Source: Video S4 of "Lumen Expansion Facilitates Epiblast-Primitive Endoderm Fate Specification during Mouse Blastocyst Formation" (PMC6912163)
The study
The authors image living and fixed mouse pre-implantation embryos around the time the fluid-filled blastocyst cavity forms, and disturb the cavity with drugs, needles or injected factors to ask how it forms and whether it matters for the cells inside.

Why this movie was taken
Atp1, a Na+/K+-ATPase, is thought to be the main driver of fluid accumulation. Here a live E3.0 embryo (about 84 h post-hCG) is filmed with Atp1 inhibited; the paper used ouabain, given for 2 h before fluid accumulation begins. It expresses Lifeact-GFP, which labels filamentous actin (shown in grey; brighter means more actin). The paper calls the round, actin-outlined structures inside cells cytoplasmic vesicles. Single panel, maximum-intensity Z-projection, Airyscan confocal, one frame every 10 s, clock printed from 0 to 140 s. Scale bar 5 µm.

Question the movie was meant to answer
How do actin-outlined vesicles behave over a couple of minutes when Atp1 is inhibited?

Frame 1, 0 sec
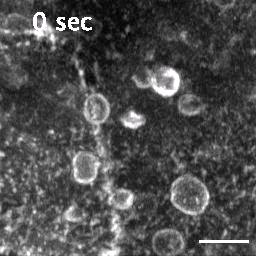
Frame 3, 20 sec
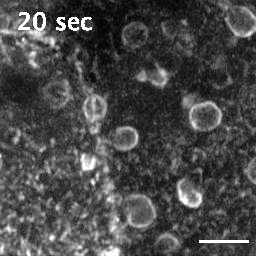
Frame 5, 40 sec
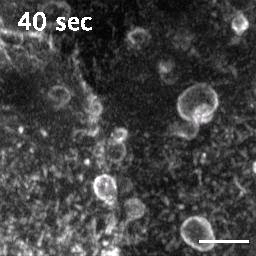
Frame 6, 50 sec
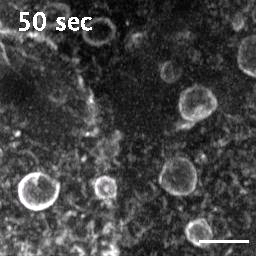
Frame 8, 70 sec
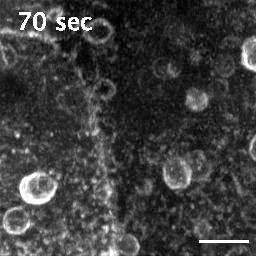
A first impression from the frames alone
Several vesicles in a row use nearly the same spot, each appearing against one that is collapsing. Frames: a small oval vesicle (0-10 sec) dims as a ring about 3 µm wide appears touching its place (20 sec). That ring shrinks while a dim body appears against it (30 sec), and a shell about 4 µm wide then overlaps the collapsing remnant (40 sec) and contracts until about 80 sec. The border repeats this more loosely: nearly the same places hold vesicles at 0-40 and again at 70-110 sec. The notes treat neighbours as independent. Inference: these could be fixed release sites, sequential compound exocytosis (a new vesicle fusing with one already open), or a collapsing body that is refilled. If the bodies are open pouches or intercellular microlumens, a local weak point in adhesion or cortex would also give repeats. Vesicles are crowded here, so chance overlap must be excluded.

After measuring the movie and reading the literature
Neighbouring vesicle bursts follow one another by chance
In one mouse embryo about to form its fluid cavity, actin-ringed bubbles appear in turn within 3 µm of one another, but 14 of 42 new bubbles overlapped a collapsing one where shuffled order gives 13.5, so there is no sign that one collapse prepares the next.

Two things limit this answer. The movie is flattened in depth and shows only actin, so contact, opening to the outside and fusion cannot be tested. And every test of the proposed coupling that could be run came out against it.

Just before the mouse blastocyst cavity opens, its cells hold round bodies a few micrometres wide that gain an actin ring, contract and vanish within about a minute. The first reader saw several in a row near one spot, each against one that was collapsing, and asked whether one prepares the way for the next.

The sequence is there. A small oval fades; a ring appears touching it at 20 s; a dim cup lies against that ring at 30 s; at 40 s a larger shell covers the bright remnant, then contracts. The shell is centred 0.8 µm from the oval, but the cup is 2.5-3.0 µm from the others. Drift and repeated frames do not explain it.

Does this exceed crowding? About twelve bodies are in view at once. I marked 42 appearances here and 84 in the untreated movie. Fourteen of 42 overlap a body about to vanish, against 13.5 when order is shuffled; in the untreated movie 20 of 84, against 23.3. Chains are no longer than chance. An artificial coupling of 40% of events here, or 20% in the untreated movie, would be detected with 80-90% power; a weaker effect here would be missed. Changing the contact threshold or adding marking error changes nothing. Nor does signal return, on average, within 60 s where a body vanished (26 and 80 bodies).

One related pattern goes partly the reader's way, in the untreated movie only. Pairs of appearances within 1.5 µm, with the earlier body gone for at least 30 s, number 127 against 92 when positions are jittered by 1 µm (p=0.002); here, 5 against 4.5. With no preferred delay, this suggests lasting favoured places, not triggering. It comes from one movie and one unblinded annotator.

The halo and shell over the oval's place could still be one pouch refilling. The paper's panel shows such a body as a cup facing the border, which both exocytosis and inward blebbing allow.

The paper follows single vesicles lost in about 60 s and persisting clusters at E3.5; the parts examined say nothing about succession. Actin coats on fused granules and inverse blebs are known elsewhere. Conclusion: a real sequence, most likely coincidental.

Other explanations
1. Static favoured places that host many events without triggering (about 15% for this chain). For: in S2, pairs of appearances within 1.5 µm at lags of 30 s or more are 133 against 98 with 1 µm jitter (p=0.003); counting only pairs with the old body gone for 30 s, 127 against 92 (p=0.002), so split tracks do not explain it. Against: main movie none (6 vs about 7; 5 vs 4.5); no preferred lag in S2 once time is shuffled. Pairs from one place are not independent, and cell outlines contribute.

2. One open pouch refilling, or repeated inward (inverse) blebbing at one spot (about 7%). For: halo then shell at f4-5; dim ring beside a collapsed one in S2 f39-40; Fig. 1F shows a cup facing the border. Against: no average return of signal 20-60 s after a body vanishes; same-centre appearances at 10-20 s lag are 1 in each movie, against 1.8 (main) and 9 (S2) with shuffled time. An annotator could merge a refill with its predecessor; the pixel test does not remove this, because it uses the marked end times.

3. Sequential compound exocytosis (about 3%). Predicts excess overlap with collapsing bodies; none in 126 appearances.

4. Splicing, drift or focus artefact: under 1%.

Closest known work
PMC6912163 (passages opened): nearest; same bodies, same 60 s life; no analysis of where successive ones arise. Left as new: only the negative test of succession and the unproven site reuse in S2.
PMC9944300 (passages opened): model of inverse blebs in Schlemm's canal cells, with actin shells forming on pressure-driven invaginations and ripening between neighbours. Differs in cell type, steady pressure, no test of site reuse.
PMC3388092 (passages opened): Lifeact-EGFP acinar cells; actin coats form after granule fusion, and a role in secondary granule fusion is suggested. Differs in granules and tissue.
PMC10656516 (opened for blebs, no match) and PMC8445475 (search abstract only): hydraulic microlumens.
PMC4359923 and PMC5532237 (search abstracts only): actin-coat contraction on lamellar bodies; bleb site selection.
A later study of inverse blebs in the mouse blastocyst is recalled from memory; searches did not find it, so it is a lead only.

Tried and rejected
Automatic ring detection: too many false rings in the speckle. Hand-marked tracks used instead and drawn back on the frames; one unblinded annotator, S2 frames 1-16 placed from an ungridded sheet. Uniform positions as the only null: in S2 gives an apparent excess (30 vs 17%, p=0.002) that disappears when crowding is kept by shuffling order (36% expected). Fixed-site periodicity: no preferred lag after time shuffling. Track splitting as the cause of S2 reuse: excluded by requiring a 30 s gap. General refilling: no average return of signal at vanished sites. One robustness run stopped on a formatting error after the main-movie thresholds and was completed in a check.

